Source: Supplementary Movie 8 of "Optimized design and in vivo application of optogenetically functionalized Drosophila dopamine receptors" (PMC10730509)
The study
The authors build light-activated versions of two Drosophila dopamine receptors by joining parts of each receptor to bovine rhodopsin, and test their signalling in cultured cells, in fly neurons and in behaviour.

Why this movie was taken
It tests one construct, optoDop1R2 V2, in Kenyon cells, the main neurons of the larval mushroom body (H24-Gal4>UAS-optoDop1R2V2, UAS-GCaMP6s). GCaMP6s is a calcium sensor, brighter when calcium rises; the display is false colour, apparently dark blue/purple for low and yellow/white for high signal. The methods describe confocal imaging of dissected third-instar brains at 7.5 frames/s, with a 470 nm LED on for 10 s after 100 baseline frames (about 13 s). Whether this clip keeps that exact timing is not stated, nor is retinal supplementation for this sample. Single panel; the caption says soma and medial lobe region, but neither is labelled. The printed clock runs from 0.000 to 66.367, apparently seconds. Scale bar length not given.

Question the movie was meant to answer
Does the calcium signal change around blue light stimulation, and if so when, where and for how long?

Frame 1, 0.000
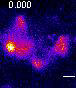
Kenyon cells are the main neurons of the larval mushroom body, the centre for odour learning. Their dendrites receive odour input in the calyx, and their axons run through the peduncle into vertical and medial lobes, where dopaminergic neurons signal reward or punishment. From other work, Dop1R2 on these axons couples largely through Gq: phospholipase C makes IP3, which releases calcium from the endoplasmic reticulum, and this shapes plasticity and memory stability. In optoDop1R2 V2, a rhodopsin-based light-sensing part replaces dopamine binding, so blue light should engage this pathway in the Kenyon cells themselves, provided the receptor carries retinal. GCaMP6s reports whether calcium follows.

The clock reads zero, so the cells are presumably still in baseline, before the LED. GCaMP6s already shows an uneven resting pattern: one compact domain is by far the brightest, a moderate domain adjoins it and a tapering one extends away, while two separate patches are joined by a faint band. These probably include lobe neuropil and clustered somata, but I cannot assign them securely. Nor does brightness alone mean high calcium, since sensor expression, packing of processes and focal depth also contribute. The useful test is how each domain changes from this starting level.

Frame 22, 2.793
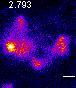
The Kenyon cells hold a steady resting calcium level over these 2.8 s. The brightest domain, its moderate neighbour, the tapering extension and the two linked patches all keep their GCaMP6s rank, and their fine speckle changes from frame to frame without a trend. GCaMP6s decays slowly, over about a second or more in neurons, so a sizeable burst of firing or store release should have outlasted this flicker. Kenyon cells are known to fire sparsely, and a dissected brain receives no odour input, so quiet is expected.

A small patch at the lower edge looks somewhat brighter than at the start, but it is cut off by the field and faint, so I would not call it a calcium event.

The light used to excite GCaMP6s may itself activate some of the opsin receptor. If so, that activation causes no visible climb here, though a constant, already raised baseline remains possible.

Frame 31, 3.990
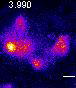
The Kenyon cells remain at rest: over these 1.2 s no domain shows a GCaMP6s rise or fall that outlasts the flicker. The brightest domain peaks for a moment near 3.6 s but is back to its usual level within a fraction of a second, too fast for GCaMP6s to release calcium after a real transient, so this is most likely detection noise. The moderate neighbour, the tapering extension and the two linked patches also hold their levels, without the shared climb expected if many Kenyon cells fired together or their stores opened.

The small patch at the lower edge keeps the level it reached in the first second, close to twice its starting brightness. A brief transient would probably have begun to fade by now, so the early rise may be the recording settling at its margin, and I would still not call it a calcium event.

The signal also shows no obvious steady decline, so bleaching is probably slight so far. This gives a usable baseline, although it cannot yet show whether the receptor is functional.

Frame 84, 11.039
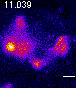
The Kenyon cells show no calcium rise over these seven seconds, but their brightest domain slowly loses GCaMP6s signal, by roughly 6%, which is beyond flicker once neighbouring frames are averaged. The moderate neighbour, the tapering extension and the two linked patches keep their levels. A loss limited to one domain argues against bleaching at a common rate everywhere. A slight focus change, which would affect a compact structure most, or calcium still settling after the start of scanning could explain it. Any later response there should be measured from the level just before the light, not from the first frame.

The longer window says more than the earlier ones. Gq signalling through IP3 typically raises calcium over seconds, so if the imaging light were progressively driving the receptor, a slow climb should have had time to appear. None does, although activation that had already levelled off before the clip began would look the same. Nor do the cells show shared spontaneous calcium waves that could later be mistaken for a light response.

If the clip follows the published protocol, the LED comes on at about 13 s, so this is probably late baseline.

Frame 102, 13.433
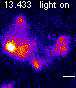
The Kenyon cells now show the first fast GCaMP6s change. The "light on" label appears at 13.167 s, the cells are still at rest at 13.300 s, and one frame later the brightest domain and its moderate neighbour have jumped by roughly a third and a quarter on the display scale. The tip of the tapering extension brightens by about a fifth. Only the part of the smaller linked patch nearest the neighbour brightens clearly; the rest of it and the larger patch do not change.

If optoDop1R2 is the cause, Gq and phospholipase C have begun raising calcium, by store release or by making the cells more excitable. The step calls for caution, though. It fits inside one 0.13 s frame, and it stops along a straight border that cuts through a single patch, which calcium spreading through cells would not produce. Even fly photoreceptors, where phospholipase C opens channels in specialised membrane, show calcium only after 10 to 25 ms (PMC5472182), and Gq-coupled opsins in zebrafish neurons took seconds to drive movement (PMC10435233). Blue light also excites GCaMP6s directly, which would produce an instant step. Continued growth, or persistence after the LED, would favour calcium.

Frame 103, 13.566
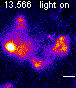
The Kenyon cell response now includes the larger linked patch: its GCaMP6s signal, unchanged at 13.4 s, rises by about 40% on the display scale within one 0.13 s frame. The band and the rest of the smaller patch rise with it, as do a small spot beside the larger patch and the patch at the lower edge. The brightest domain and its neighbour hold their raised levels without climbing further.

This lag is most simply one of scanning. In the frame before, tissue on one side of a straight line had stepped and tissue on the other had not, so the scan was probably partway across the field when the change came. No delay in receptor coupling is needed. The border is so sharp that the change took at most a few milliseconds of recorded time, faster than Gq signalling is expected to raise calcium. Either the light altered the sensor or its excitation at once, or the scan paused during the LED and resumed mid-frame, so that the true rise fell in an unrecorded gap. The same paper's bPAC and optoDop1R1 cAMP films step just as abruptly, the bPAC film with a bright line at the border, so the step alone is not specific to this receptor.

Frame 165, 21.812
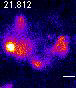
The Kenyon cells hold a raised GCaMP6s signal for about five seconds, then lose it slowly. The moderate neighbour and the larger patch stay within a few percent of their peak to about 18.9 s. The larger patch then drops over about a second, and by 21.8 s both linked patches have lost nearly half of their rise and the neighbour about a third. The brightest domain's core sits at the top of the display range, so a loss shows only in its surroundings, and the tip of the tapering extension hardly changes.

The "light on" label is gone by 13.965 s, after six frames, with no matching drop. If it tracks the LED, directly excited fluorescence should have vanished within a frame, so persistence favours real calcium, or a lasting effect of the light on the sensor. The decline is slower than GCaMP6s unbinding, but receptor-driven calcium in cultured cells can fade with a half-time near 9 s (PMC5138832), so a Gq signal winding down would fit. If the label marks only onset and the clock runs through a 10 s LED, to about 23 s, the cells are fading under light instead, through receptor shut-off, store depletion or bleaching. A sharp fall near 23 s would reveal an optical component, unless the recording skipped the LED period.

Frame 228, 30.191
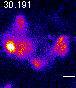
The Kenyon cells keep losing GCaMP6s signal over these eight seconds, more slowly than before. The larger patch falls until about 25 s, regains about a sixth of its original rise near 27 to 28 s and is down again by 30 s. The band lifts with it, the neighbour barely. The brightest domain also dims, by about 5% including its rim, although its core is still near the top of the display range. The smaller patch and neighbour drift down by a few percent, and the tapering tip holds its raised level.

No domain drops sharply around 23 s, the test I set earlier. If the clock runs through a 10 s LED, direct sensor excitation contributed little and the calcium signal was already fading under light, as receptor shut-off or store depletion could produce. If the LED ended with the label, or fell in a gap in the recording, no step was expected, and this is simply a late tail as pumps and exchangers probably clear calcium.

Slow bleaching could also cause mild dimming. The brief lift near 27 s is only a little larger than the patch's slow wobble before the light, so it is at most a hint of renewed release, and it does not start repeated calcium waves in this interval.

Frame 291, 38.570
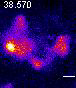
The Kenyon cells are still settling, and the slow decline now shows mainly in the brightest domain. Its GCaMP6s signal, including the rim, falls by another 4 to 5%, gradually across the whole interval, while its near-ceiling core shrinks in step. As I suspected, the display ceiling hid part of the earlier fall. The neighbour and smaller patch ease down by a percent or two, the larger patch holds after its own drop, and the tapering tip stays at its raised level.

A decline this late is too slow for GCaMP6s unbinding alone. Calcium in that domain may still be draining as lingering Gq signalling fades and pumps and exchangers remove it. Bleaching or a small focus drift could do the same. Bleaching should dim all domains by a similar fraction, which the steady larger patch and tapering tip do not show. The same domain also lost signal before the light, however, when the others were mostly steady, so part of this fall may be a slow drift of its own and not the tail of the response. No domain shows a renewed rise, so the light response has not led to oscillation.

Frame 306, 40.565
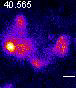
The Kenyon cells begin a further small loss of GCaMP6s signal over these two seconds, and it is shared. The larger linked patch falls by about 6%, mostly after 39.4 s, the smaller patch starts to dim in the last frames, and the moderate neighbour eases by about 4%. The brightest domain continues its slow decline, with its near-white core smaller on average although it grows and shrinks between neighbouring frames. The tapering tip only flickers.

A loss that appears in several domains within about a second, after a steady stretch in the larger patch, is less like an independent flicker in each. It could be residual calcium draining as the last Gq drive fades and pumps and exchangers gain on entry and leak. A slight focus or position shift would also act on several domains at once and is at least as likely, because nothing visible triggers a change here.

The cells are therefore not yet at a steady level. Whether they return to the pre-light level matters, because a lasting excess would point to lingering Gq signalling or to a shift of the tissue.

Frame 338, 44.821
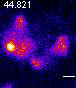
The Kenyon cells complete the shared loss that began before 40.6 s and then partly settle. The larger linked patch falls a little further to about 41.5 s and holds there with a slight wobble; the smaller patch and the band do the same. These domains are now at or just below their level before the light. The neighbour is within a few percent of its own pre-light level. The brightest domain keeps dimming, by another 3 to 4% including its rim, yet remains clearly above where it stood at 13 s, and the tapering tip also stays raised.

The cells have thus recovered unevenly. In the linked patches, calcium removal by pumps and exchangers has probably caught up with entry and leak. In the brightest domain a longer Gq-driven tail, denser sensor with a hidden earlier peak, bleaching or focus drift could each prolong the fall. The near-white centre looks fuller at the end, but a similar enlargement has come and gone before, so I do not count it as a new rise. Nothing suggests a delayed second release from stores.

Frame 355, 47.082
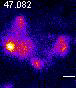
The Kenyon cells show no new calcium event over these two seconds. The brightest domain pauses in its decline and its GCaMP6s core keeps flickering around the same size, so the fuller centre at 44.8 s was not the start of a rise. The moderate neighbour has somewhat fewer bright speckles from about 46.3 s, and the tapering extension and both linked patches look slightly weaker at the end. Each of these differences is close to the frame-to-frame variation, so I would call it at most a hint of slow dimming.

If that dimming is real, residual calcium clearance and gradual bleaching would look alike here, and flickering, near-ceiling pixels in the brightest domain could hide a loss of a few percent. More than 30 s after the "light on" label appeared, no domain has produced a lasting second rise, so the light response remains a single, slowly fading episode.

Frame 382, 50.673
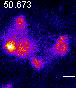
The Kenyon cells show one continuing change over these 3.6 s: the brightest domain dims again, by about 5% including its rim, and its near-white core shrinks on average. The moderate neighbour regains the bright GCaMP6s speckles it seemed to have lost, and the linked patches are no weaker than before, so the slow dimming I hinted at in those domains at 47.1 s was probably flicker. The tapering tip is slightly brighter, not dimmer.

The brightest domain has now come back to about the level of the first seconds, still above its lower level just before the light. A fall restricted to this domain does not look like bleaching at one rate everywhere. Calcium drained more slowly from this compartment, or a slow focus change that favours the tapering extension at its expense, would fit. In the other domains a steady signal fits calcium entry and leak balanced by pumps and exchangers, but it does not show that Gq signalling has ended: a weak, constant receptor drive, perhaps sustained by the imaging light, could hold the same level.

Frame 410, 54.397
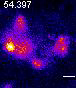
The Kenyon cells hold a steady level over these 3.7 s, with no GCaMP6s change in any domain that outlasts flicker. The brightest domain's decline has now levelled off, and its core only fluctuates. The tapering extension keeps its bright tip, and the moderate neighbour and both linked patches vary without a trend.

About 40 s after the "light on" label appeared, the lack of any renewed rise fits a receptor signal that has ended or become too weak to shift calcium further. Bovine rhodopsin belongs to the vertebrate visual opsins, which lose their retinal after activation and are not readily switched back by light (PMC10435233), and phosphorylation and arrestin can silence it sooner. If optoDop1R2 V2 keeps these properties, part of its pool may now be inactive, probably limiting any continued drive from the imaging light. Steady calcium alone cannot separate that from weak, constant Gq signalling balanced by calcium removal.

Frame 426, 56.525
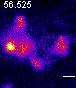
The Kenyon cells stay at their settled calcium level over these two seconds. The smaller linked patch dips near 54.7 to 54.8 s and is back within about 0.2 s, and the brightest domain is lower in one of the same frames. The moderate neighbour's bright GCaMP6s speckles come and go between single frames while its overall level holds. All of these changes are too brief to be trusted as calcium events with this slow sensor. The tapering extension and the larger linked patch hold.

The one shared dip is a loss of signal lasting a frame or two, faster than GCaMP6s can release calcium, so it suggests detection noise and not synchronous firing or store release. Sparse firing in single Kenyon cells could still go unseen, because each domain probably pools many axons or somata. The steady level therefore speaks for the population, and adds nothing new on whether weak Gq signalling persists.

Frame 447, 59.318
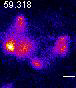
The Kenyon cells stay at their settled calcium level over these 2.8 s. The smaller linked patch shows a few more bright pixels for a moment near 58.0 s, but its mean GCaMP6s level does not move beyond noise, and a sizeable calcium rise would have lasted longer with this slow sensor. The brightest domain, the tapering extension and the larger linked patch only flicker.

The moderate neighbour's bright speckles also come and go from frame to frame, sometimes sparse and sometimes plentiful, while its average level is unchanged to the end. Its speckle pattern is therefore a poor guide to calcium, and there is no sign of dimming from clearance, bleaching or focus drift there. Nothing here points to renewed Gq-driven release.

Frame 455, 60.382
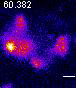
The Kenyon cells stay at their settled calcium level over this second, with no GCaMP6s change that outlasts flicker. The moderate neighbour's bright speckles again vary between frames, most plentiful in single frames from about 60.0 s, while its average level holds, so neither clearance nor bleaching is visible there.

The brightest domain has a slightly fuller near-white centre from about 60.0 s to the end. This is within the range it has already covered, and no other domain rises with it, so I do not read it as renewed store release. The tapering extension and both linked patches vary without a shared direction.

About 47 s after the "light on" label appeared, the population still behaves as though calcium entry and leak are matched by removal. One more quiet second cannot show whether weak Gq signalling is part of that balance.

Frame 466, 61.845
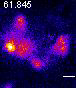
The Kenyon cells stay at their settled calcium level over these 1.5 s. The brightest domain loses the fuller GCaMP6s centre it had at 60.4 s: the near-white core thins by 61.3 s, partly refills at 61.6 s and is smaller again in the last frame. That supports reading the fuller centre as fluctuation and not renewed store release.

The smaller core could also be a slight real decline, from residual calcium clearance, bleaching or focus drift, but it has reversed once already and no other domain dims with it. The moderate neighbour, the tapering extension and both linked patches only flicker. With no shared direction of change, the population gives no sign that Gq signalling is either restarting or visibly winding down further.

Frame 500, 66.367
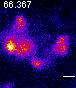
The Kenyon cells end the recording at a nearly settled level, with no abrupt GCaMP6s change over these last 4.5 s. The brightest domain's core refills at times after its thinning at 61.8 s but shows no trend. The smaller linked patch is slightly weaker on average, while the moderate neighbour, tapering extension and larger patch only flicker. A renewed Gq-driven release would probably have lifted several domains for seconds.

Across the clip, then, the population gave one response: an abrupt step under the "light on" label, about five seconds of high signal, then an uneven fade, longest in the brightest domain. The linked patches end 4 to 6% below their level just before the light, the neighbour about 4% above it and the brightest domain roughly 6 to 11% above it, while the tapering tip never loses its rise of about a fifth. Ends on both sides of baseline suggest that slow focus drift or bleaching adds to calcium. Persistence beyond the label favours real calcium, but the step is too sharp to be a measured calcium rise. The movie alone cannot assign it to optoDop1R2 V2; that needs controls lacking the receptor or retinal.

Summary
Kenyon cells carry odour signals through the larval mushroom body, where dopamine shapes learning. Dop1R2 can couple to Gq and also Gs (PMC12240586); through Gq and IP3, optoDop1R2 V2 should let light release stored calcium, with GCaMP6s reporting it.

Before the light most domains were steady, but the brightest lost about a tenth of its signal over 13 s. The "light on" label ran from 13.167 to 13.832 s. The cells were at rest at 13.300 s; by 13.433 s the brightest domain, its neighbour and the tapering tip had stepped up, and by 13.566 s so had the linked patches. A straight border across one patch shows that this order came from the scan and not from the cells. The signal stayed high to about 18.9 s, then faded unevenly. The linked patches lost nearly half their rise by 21.8 s and were back to the pre-light level soon after a last shared drop near 40 to 41.5 s. The brightest domain declined gradually until about 50 s. The tapering tip stayed raised. From about 51 s the cells changed little. No lasting second response appeared.

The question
Partly. The GCaMP6s signal clearly changes at the light: one abrupt step between 13.300 and 13.566 s, high to about 18.9 s, then a fade with a time constant of roughly 15 s in the neighbour and larger patch. On the display scale the rise is about a third in the brightest domain and larger patch, a quarter in the neighbour and smaller patch, a fifth in the tapering tip and almost nothing along the middle of that extension. At the end the linked patches are 4 to 6% below their pre-light level, and the brightest domain and tapering tip above it, so recovery is not uniform. Display saturation in the brightest core hides its peak.

Persistence after the label and unequal rises favour calcium over added light alone. But the step is sharper than Gq signalling should allow, so its speed is not a measured calcium rise time. Soma and lobe cannot be assigned securely. Without receptor-free or retinal-free controls, the movie cannot attribute the response to optoDop1R2 V2.

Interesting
1. The step takes at most a few milliseconds of recorded time. The bPAC and optoDop1R1 films, with a cAMP sensor, step just as abruptly, and in the bPAC film a bright line marks the border and dim tissue beside the mushroom body also brightens. The scan may have paused during the LED, hiding the real rise, or the light may have changed the sensors directly. I am confident of the sharp border, not of the cause. Acquisition timestamps and a receptor-free GCaMP6s brain given the same light would decide.

2. Recovery differs between domains: the linked patches return by about 41 s, the brightest domain falls until about 50 s, and the tapering tip keeps its rise. Calcium clearance, receptor level or coupling may differ between compartments, but a slow focus change could raise one domain and lower another. Moderate confidence in the difference, low in its meaning. Volume imaging with a calcium-insensitive marker would test it.

3. At 13.566 s a small spot beside the larger patch and the patch cut off at the lower edge brighten with the rest, and both then fade over seconds to tens of seconds. They could be outlying Kenyon cell somata or processes sharing the response, or share an optical effect. Moderate confidence in the change, low in its identity. Repeated stimulation in raw, wider-field data with a membrane marker would show whether they respond reliably.

